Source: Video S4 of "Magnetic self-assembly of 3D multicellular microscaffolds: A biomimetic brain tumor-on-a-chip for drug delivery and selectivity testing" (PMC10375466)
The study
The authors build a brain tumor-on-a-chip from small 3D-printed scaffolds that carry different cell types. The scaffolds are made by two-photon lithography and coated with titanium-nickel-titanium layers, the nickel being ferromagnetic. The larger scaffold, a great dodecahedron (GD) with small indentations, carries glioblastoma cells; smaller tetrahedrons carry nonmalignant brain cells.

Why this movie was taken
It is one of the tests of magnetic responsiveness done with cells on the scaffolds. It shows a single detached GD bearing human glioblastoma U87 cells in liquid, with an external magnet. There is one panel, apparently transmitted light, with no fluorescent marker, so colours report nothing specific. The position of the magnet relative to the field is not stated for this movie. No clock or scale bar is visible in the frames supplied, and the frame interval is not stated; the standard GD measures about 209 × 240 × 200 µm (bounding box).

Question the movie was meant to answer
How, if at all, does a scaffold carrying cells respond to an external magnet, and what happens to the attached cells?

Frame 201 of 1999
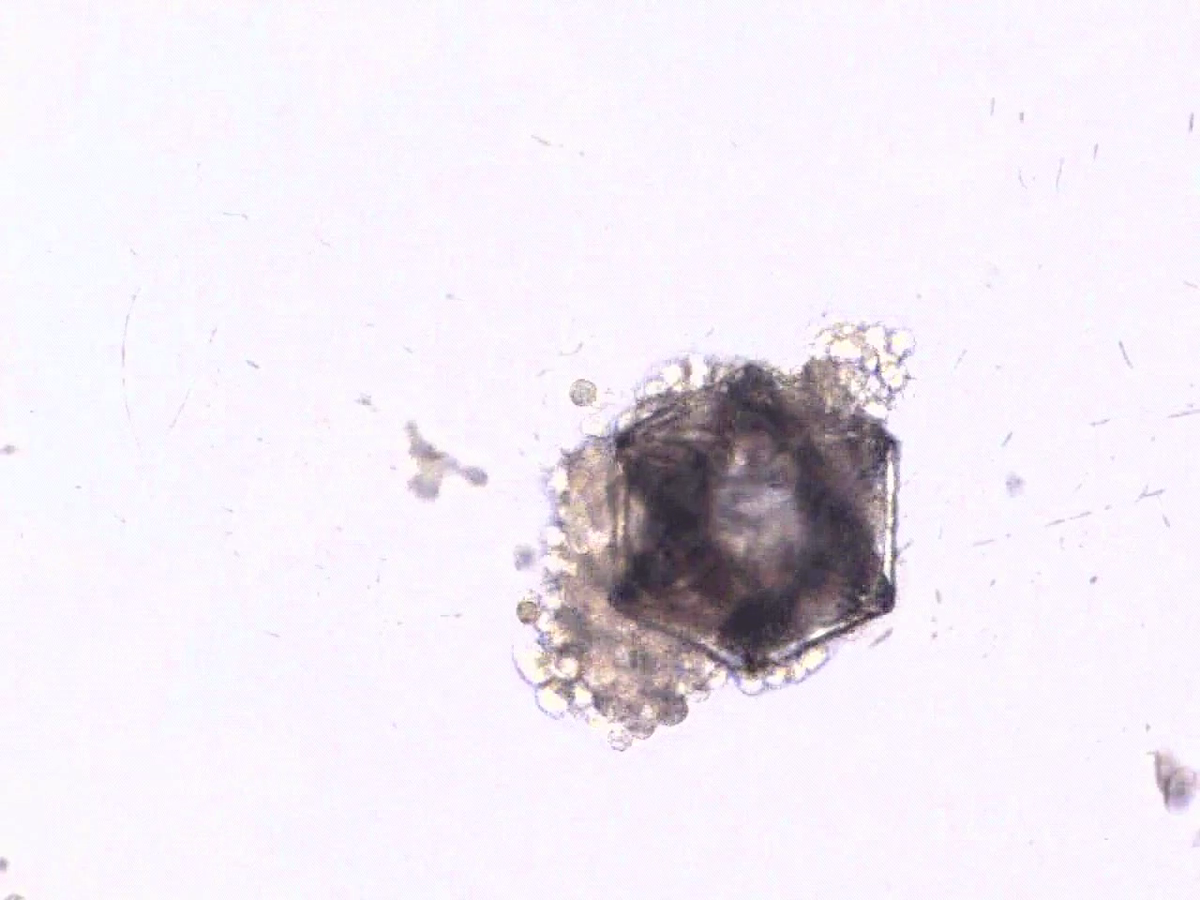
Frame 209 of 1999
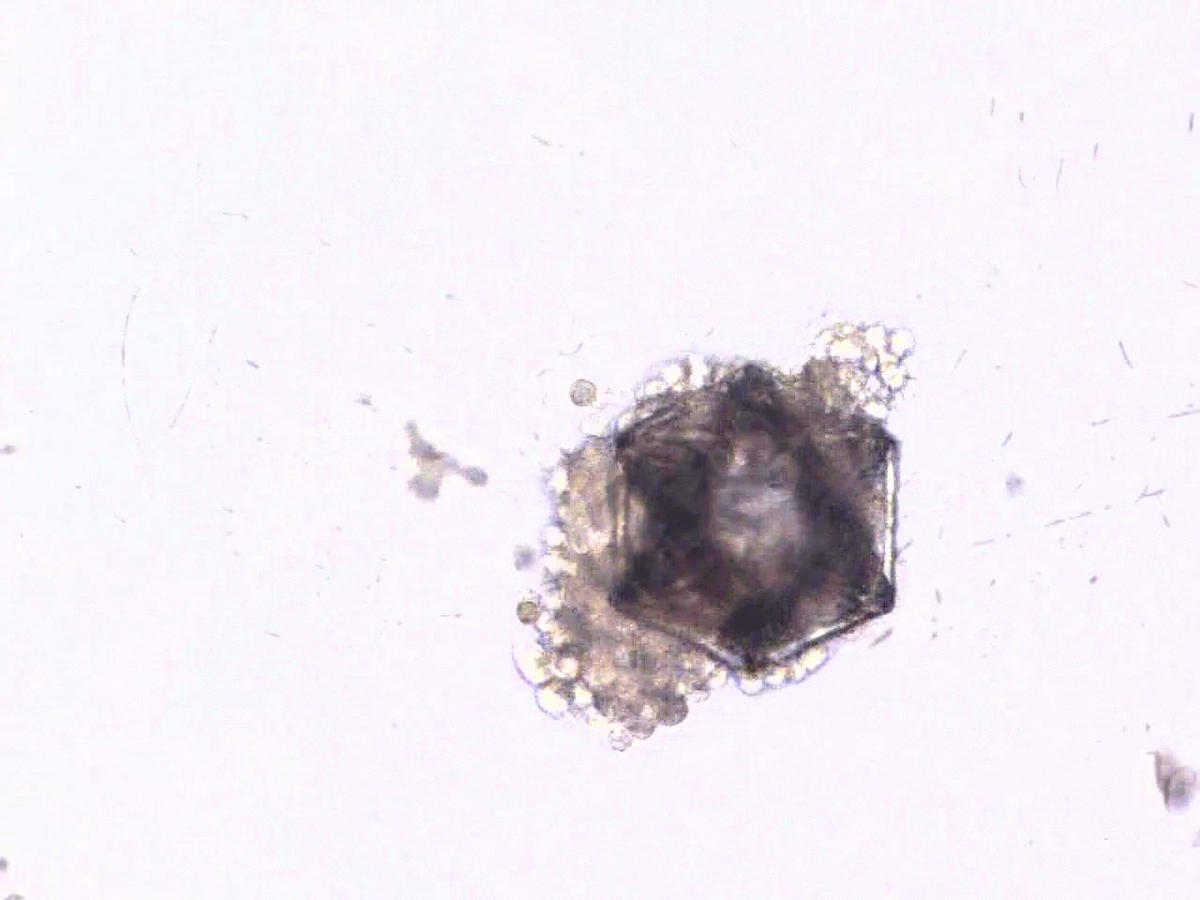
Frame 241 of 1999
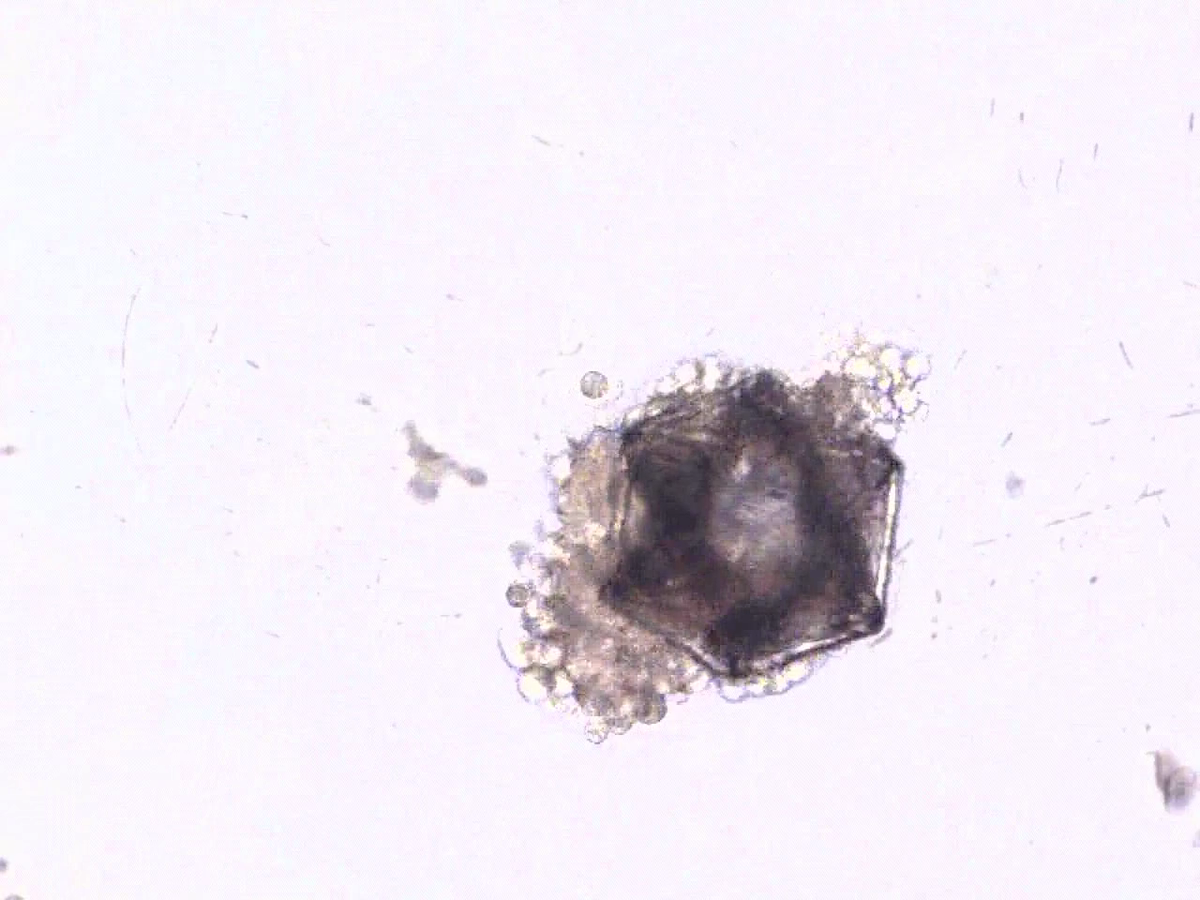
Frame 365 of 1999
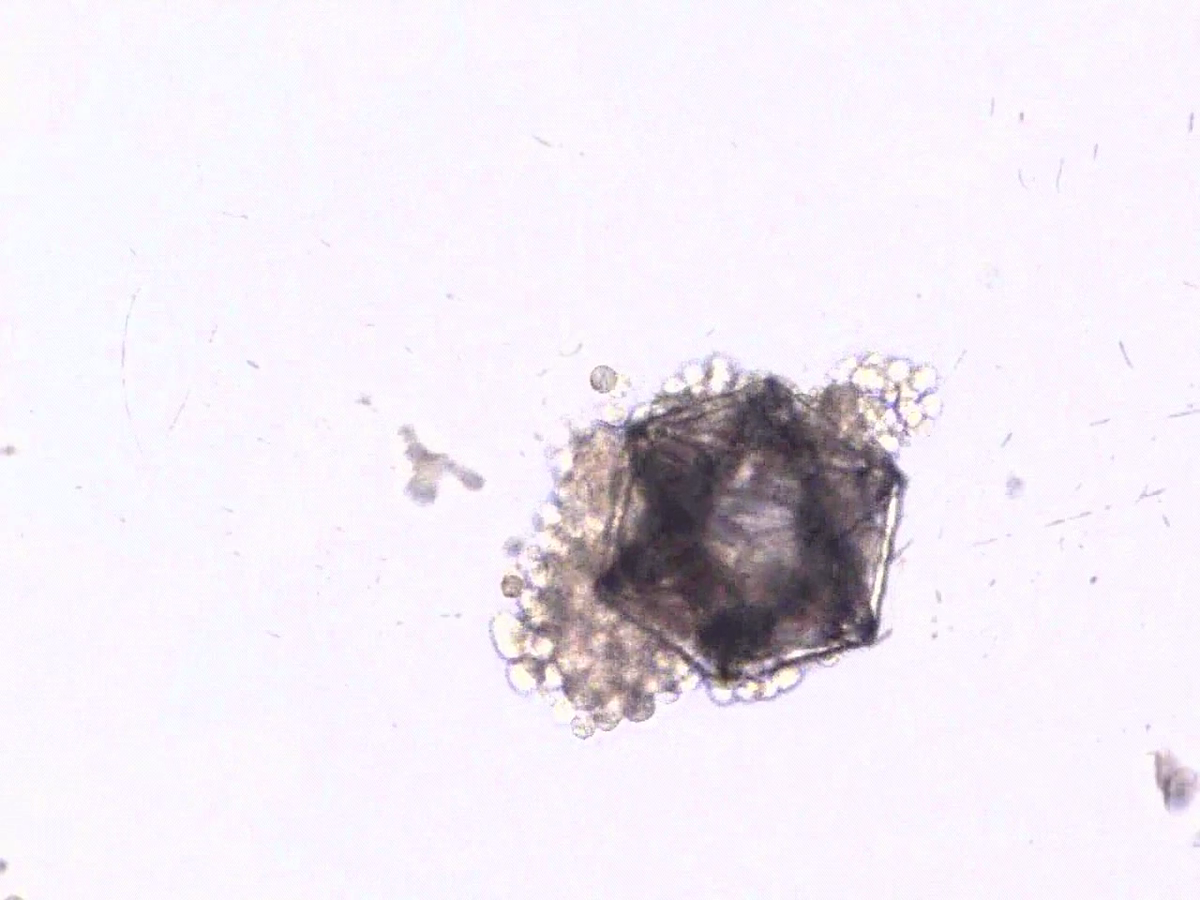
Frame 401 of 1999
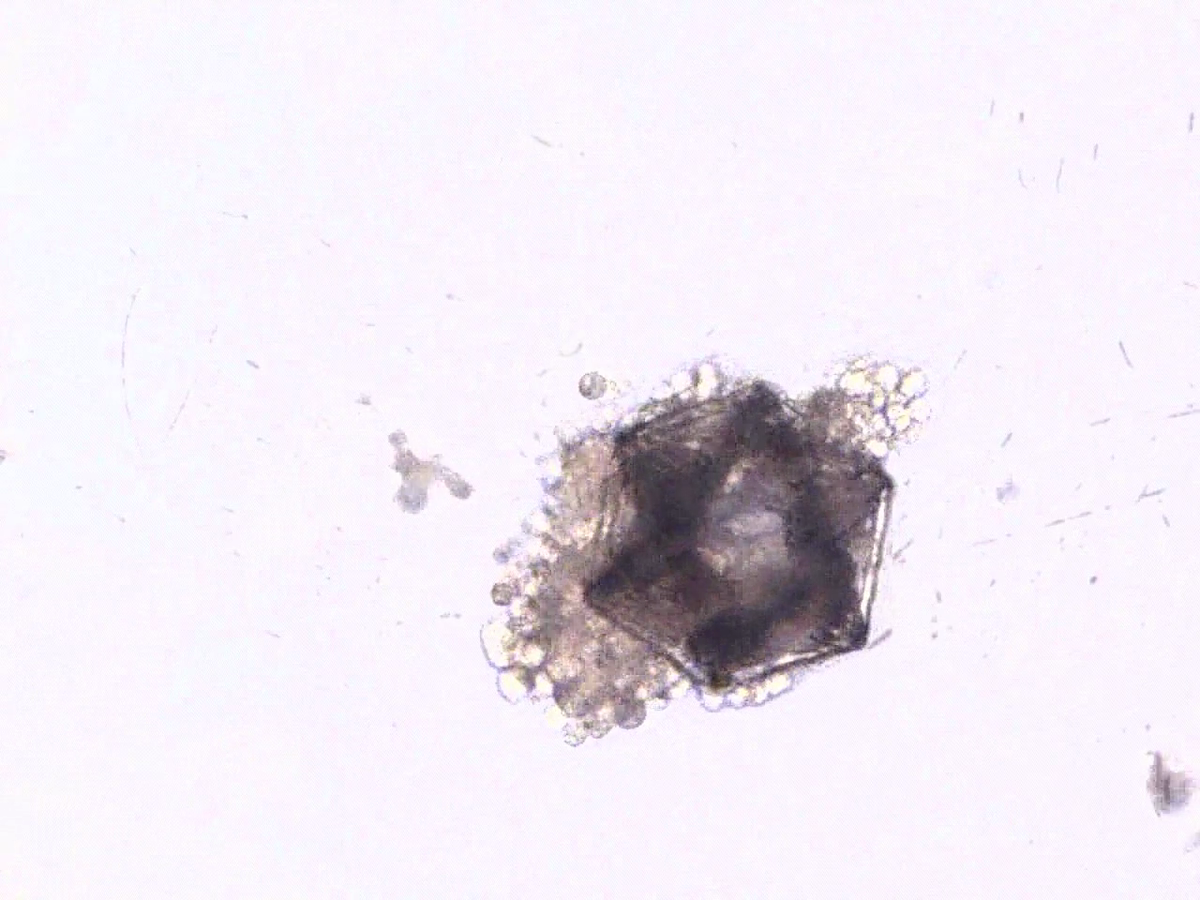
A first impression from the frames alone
An outlying cell lags in fast turns and recoils at rest, like a bead on a soft tether. Seen in frames: the cell covers about two-thirds to three-quarters of its rigid path in fast turns, trails on either side according to the turn direction, and creeps 1-3 µm back as the scaffold slows. Established: fluid dragged by a rotating body should not restore the lag once the body slows. Inference: a compliant link, such as a deformable neighbouring cell, a membrane tether or a strand of matrix, stores strain and relaxes over one to several images. If so, scaffold rotation could serve as a crude rheometer of a single cell-cell link.

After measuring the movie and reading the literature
A loosely held cell trails and springs back
When a magnet turns a tiny cell-coated scaffold, one tumour cell sticking out from it falls behind by about a quarter of each fast turn and then, after 9 of 9 turns, creeps partly back as the scaffold slows, as if held by a soft stretchy link, while ten other rim patches stay nearly locked to the scaffold.

The movie shows a magnetised scaffold coated with U87 glioblastoma cells being rocked through about 18 degrees. It holds only 50 distinct images. What cannot be tested comes first: the link cannot be seen, no clock or stain is available, there is no true free bead, and the finding rests on one cell.

After registering the scaffold in every image, I asked how well its rim followed. Ten rim patches and three corners covered 97-102% of their rigid path in ten fast images. The outlying cell fell short in all ten, covering 78% on average. It trailed on either side according to turn direction, with changes of up to about 9 pixels, or 7 um, against noise near 0.1 pixel.

The telling part is what follows each turn. The scaffold keeps creeping the same way, so simple drag should add to the lag. Instead the cell caught up in 17 of 21 slow images and, counted by turn, in 9 of 9. Two floating objects served as imperfect controls: a blurred particle close by caught up in 1 of 21 images and debris farther off in 0 of 21. A model with a restoring term predicts held-out images better than drag alone or delayed fluid.

Some measurements go against a simple spring. Recovery stops short, with different resting positions after the two turn directions. The nearby particle moves slightly late in the lab frame, which I cannot explain. Two control patches drift about 0.15 pixel in the catch-up direction. Two cells at the lower edge could not be tracked, so others may also be compliant.

I support a soft, lossy attachment but not its identity. The pale neighbour could not be separated from the outlier. Using the paper's panel times, drag is at most about 3 pN and stiffness about 0.3 pN/um, both order-of-magnitude inferences. The steady tether force for U-87 MG is 33 pN, so pulling out a fresh membrane tether is unlikely.

The passages, figures and captions I read show the rotation and do not track cells. Recoil of cells dragged on soft tethers is known, most closely in trypanosomes. This is a small new instance. Using it as a rheometer is untested and would need frame times, a free bead at the same depth and stains for the link.

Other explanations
(1) Late fluid motion carrying an unattached cell, 0.06. FOR: in the lab frame the blurred particle has a delayed response (f1=0.075 [0.04,0.12] beside f0=0.09), unexplained, and it moved 0.2-1.9 px per slow image, comparable with the recoil. AGAINST: that never outran the scaffold: catch-up 1 of 21 for the particle and 0 of 21 for debris, against 17 of 21 for the cell; delayed-fluid model cross-validates worse (0.79 against 0.59 px), and once elasticity and an angle-dependent rest are allowed the delay term is -0.003 (se 0.016). At frame 1801 the cell recoiled 1.7 px in the body frame with zero rigid path while both tracers moved at most 0.6 px. The tracers are at other depths or distances. (2) Tracking, codec or rolling-shutter artefact, 0.03: rim patches at the same rows show none; lag is present in cleanly refreshed images 241, 1041, 1681 and 1841. (3) Tilt or parallax, 0.03: angle-only model rms 2.09 px; affine terms tiny. (4) Slip or friction with no elasticity, 0.03: would not return; but the partial recovery shows that slip, creep or an angle-dependent rest adds to elasticity.

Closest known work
Nearest: PMC10032539 (opened at passages). Trypanosoma cruzi under flow are dragged on membrane nanotubules and return near their original position when flow stops. Same: drag-loaded cell that recoils. Different: organism, imposed flow, filaments imaged. What is left as new: one human tumour cell on a magnetically turned scaffold, with a visible lag, partial recoil and simple fit. PMC8230032 (opened at passages): review of neutrophil tethers, Kelvin-Voigt response and slow retraction. PMC3701085 (opened at passages): U-87 MG tethers pulled by optical tweezers, 33 pN; used as a force check. Abstracts only: PMC4928115, PMC9576269 and PMC10045894. One search on magnetic cell carriers gave no report of trailing and recoil of a cargo cell; that search was not exhaustive.

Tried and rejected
Background marks as a dish fiducial: rejected, the same scratches sit in S2 and S3, so they belong to optics or stage; scaffold and debris jump together at frame 401, excluded from the counts and from checks fits but not a check. Pale overlapping cell as stretched element: inconclusive. Drag-only, angle-only, speed-plus-angle and delayed-fluid models: fit worse. My earlier statement that image 881 is a full refresh is withdrawn: its block still refines afterwards. Lowest cell and its neighbour: lost or poorly tracked, not used. S5: too few images.

